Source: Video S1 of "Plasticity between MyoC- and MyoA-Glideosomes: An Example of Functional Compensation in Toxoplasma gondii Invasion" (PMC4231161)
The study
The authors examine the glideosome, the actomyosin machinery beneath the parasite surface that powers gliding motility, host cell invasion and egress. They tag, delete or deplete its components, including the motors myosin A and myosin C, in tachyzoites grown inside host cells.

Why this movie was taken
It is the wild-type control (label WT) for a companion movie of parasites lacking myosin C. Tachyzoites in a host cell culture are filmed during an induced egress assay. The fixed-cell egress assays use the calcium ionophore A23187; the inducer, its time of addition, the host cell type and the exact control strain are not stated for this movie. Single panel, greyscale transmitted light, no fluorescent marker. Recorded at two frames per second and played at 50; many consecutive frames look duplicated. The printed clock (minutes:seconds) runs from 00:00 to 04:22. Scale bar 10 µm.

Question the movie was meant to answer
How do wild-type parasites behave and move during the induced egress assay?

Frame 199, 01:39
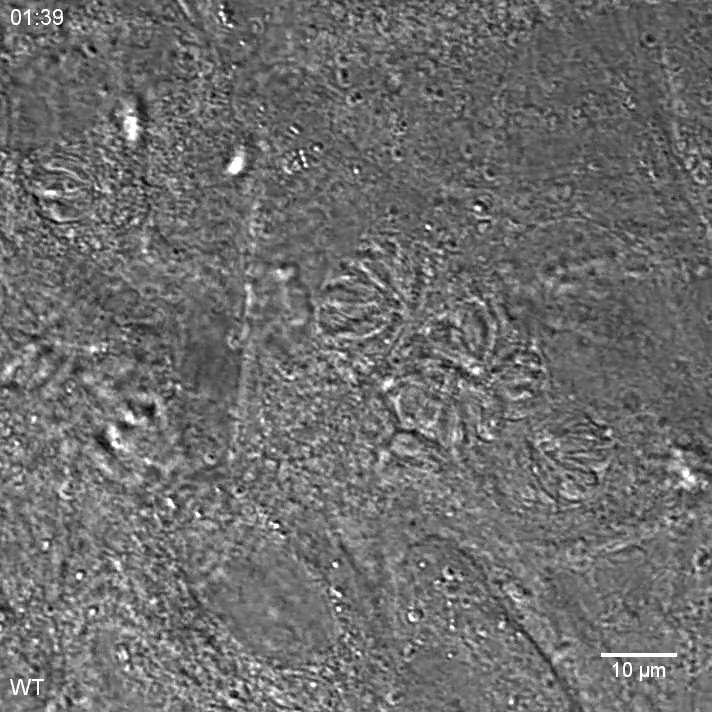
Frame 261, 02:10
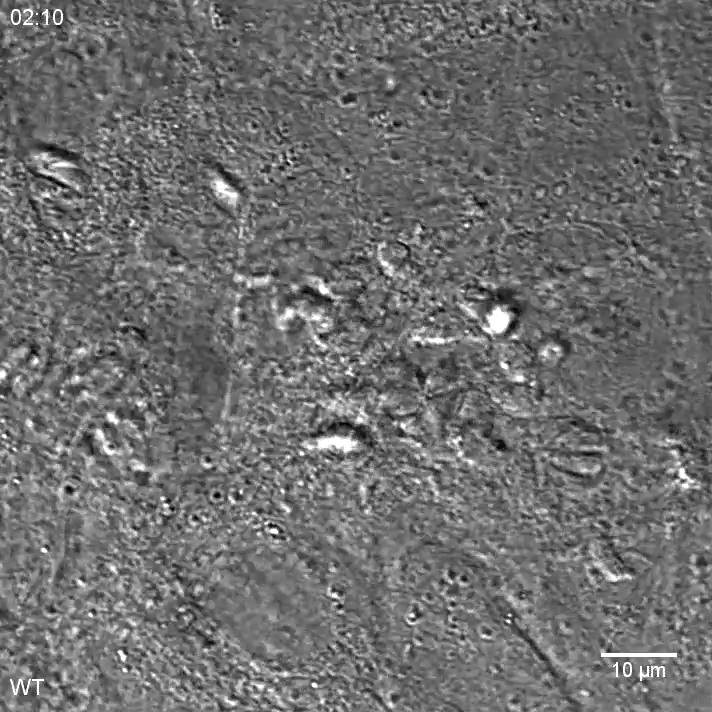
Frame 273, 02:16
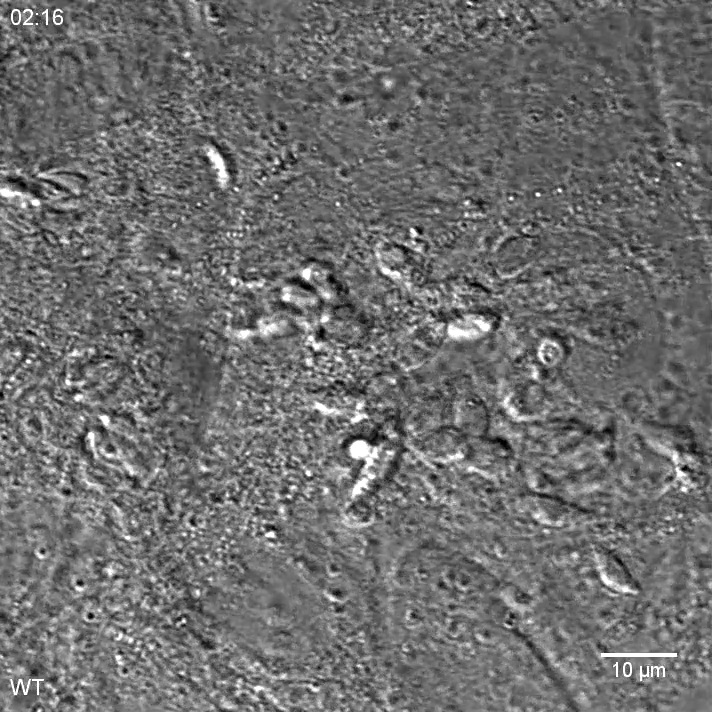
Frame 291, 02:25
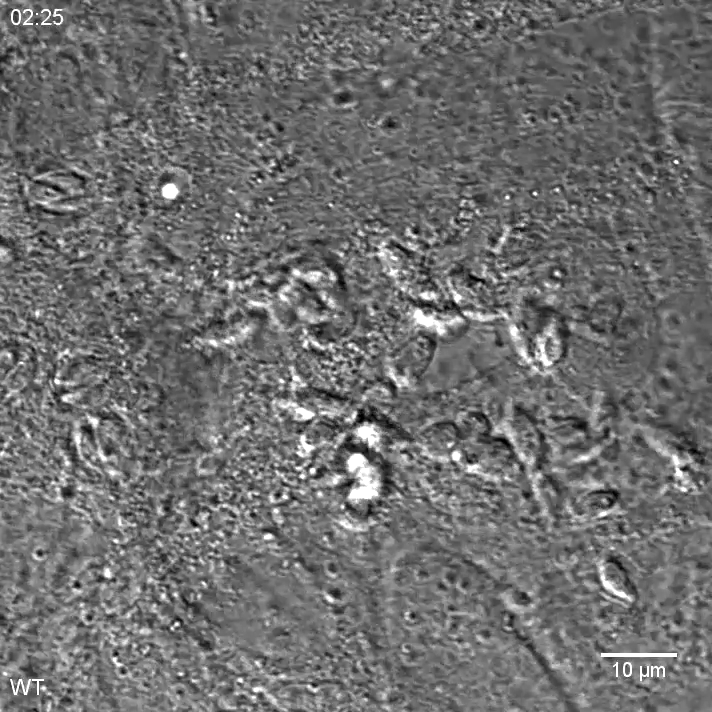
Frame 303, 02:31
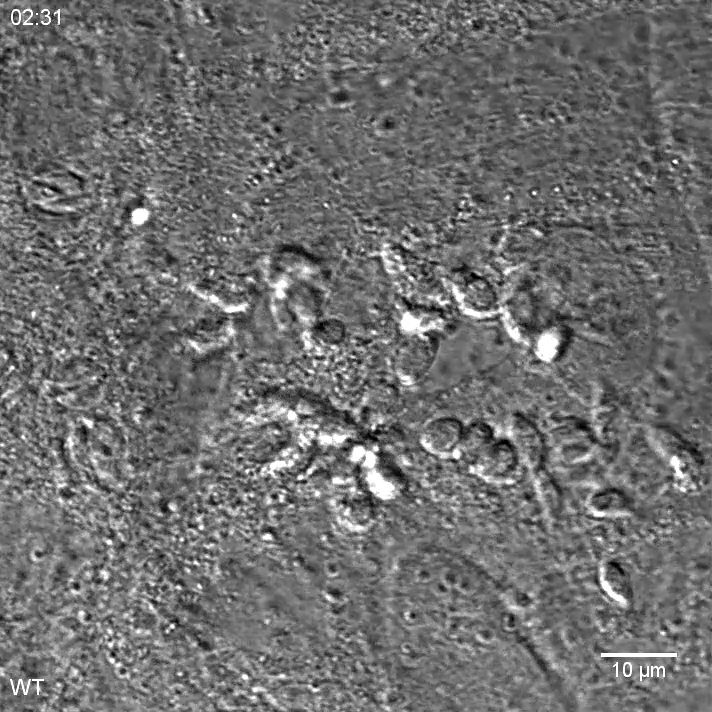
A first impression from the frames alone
Egress passes through three neighbouring vacuoles in about 25 s while vacuoles elsewhere wait about a minute or longer. Frames: the adjoining rosette stirs first (about 01:40), the third vacuole thins and a parasite emerges from the rosette by 01:53-01:55, and the bigger rosette breaks up at 02:00-02:05. The far-left groups and the two-parasite vacuole rearrange only from about 02:43-02:55. Established: a bath-applied inducer should reach all vacuoles in such a small field almost together, and parasite egress can be driven by calcium and by host ionic changes. Inference: the order follows the host cell more than the drug, so one vacuole may trigger its neighbours through host permeabilisation, ion loss or released factors. Vacuole size or age is an alternative. A refocus at 01:47-01:51 hides part of the sequence.

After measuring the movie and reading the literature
Three neighbouring parasite groups break out close together
In one drug-treated culture, three neighbouring groups of Toxoplasma start to break out within about 15 seconds of each other and the other three groups visible start about 15 to 65 seconds later, but neither this movie nor the paper's others can show whether sharing a host cell is the reason.

The claim needs a host-membrane marker, a leak or calcium dye and many infected cells. None is available, so the cause is untested.

What is seen: the movie holds six vacuoles or groups. I measured how fast each loses resemblance to itself, corrected for small shifts and background. Three adjacent ones go first. The upper rosette and the right lobe of the big rosette stir at 100-101 s, the fan-shaped vacuole at 112-116 s; both rosettes break up at about 120 s, and a parasite has left the fan by 128-132 s. The other three come later: two far-left groups at about 130-138 s and a small upper-left vacuole at 162-183 s. The burst is therefore real, but only one of three outsiders waits about a minute. Far-left timing is blurred by refocusing and by host texture that moves from 138-143 s.

What it means cannot be decided. Against triggering, the two rosettes start together, and the fan moves before either bursts. The lobes of the big rosette differ by about 17 s, as much as the three vacuoles differ from each other. Whether the three share a host is unclear: a line separates the rosettes and two nucleus-like ovals lie beside them. In S3, two vacuoles in clearly separate hosts release their first parasites within 3-7 s.

S5 can be read both ways. Two neighbours start at about 135-147 s. A third, apparently in the same granular host as one of them, shows sustained motion only from 207-219 s, near the start of a separate host at 204-237 s. However, it also shows a transient at 150-156 s, and if that counts it lags by only 15 s, which fits coupling. The separate host shows a similar transient with one setting only. S2 has one vacuole; S4 and S6 do not egress.

Ionophore was added just before recording, so independent response times explain the spread simply; maturity is confounded with position, the smallest vacuole going last. Three earliest of six being adjacent has about a 1-in-20 chance and was chosen afterwards (inference).

The paper uses the movie for twirling; every egress graph opened gives endpoint percentages. The nearest paper opened, PMC4223073, shows ionophore-induced permeabilisation of infected cells, a possible route but no timing between vacuoles. New here are only six onset times. Verdict: a true cluster in one movie, probably ordinary scatter in response time; coupling is neither shown nor excluded.

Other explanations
1. One vacuole triggers neighbours by host permeabilisation, ion loss or released factors (about 15%). For: C follows A by 12-15 s; S5 transient; ionophore-treated infected cells are known to permeabilise through PLP1 (PMC4223073). Against: A and B start together; C moves before A and B break up at about 120 s; S3. No leak marker.
2. Shared host state synchronises vacuoles without signalling between them (about 15%). For: A and B coincide. Against: shared host unproven (two nucleus-like ovals beside the trio, a line between A and B); S3.
3. Vacuole size or age: large rosettes first, smallest vacuole last, confounded with position in 6 of 6. Cannot be excluded; could be the reason for the independent latencies.
4. Mechanical disturbance, far-left groups only (about 10%): they move just after the trio bursts, and host texture moves 138-143 s. Against: the vacuole's motion is stronger and begins about 4 s earlier.

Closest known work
PMC4223073 (opened at passages): ionophore leads to PLP1-dependent permeabilisation of most infected cells, and pH and potassium influence motility and egress. It gives a plausible route for coupling. The passages read do not compare vacuoles of one host.
PMC4231161 (source, opened): same movie, endpoint percentages only.
PMC9113570 (opened, word search only): vacuole acidification at egress; no passage on neighbouring vacuoles found.
PMC8986705, PMC9624417 (abstracts only): ionophore-induced calcium rise and egress signalling; not opened, not tests.
Left as new: only onset times for six vacuoles in one movie. Six searches of open titles and abstracts found no study of timing between vacuoles of one host; weak evidence of absence.

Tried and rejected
Whole-frame phase correlation for drift: peaks too weak. Wide upper-left region: dominated by a gliding parasite. Far-left middle region: never above 0.16 over background. S6 right region: gain too small. Averaged frames to trace host borders: inconclusive. My earlier reading that S5 refutes coupling was withdrawn: with other lags and tighter regions the third vacuole shows an early transient at 150-156 s, and the lower-left host shows one at 159-162 s with one setting.

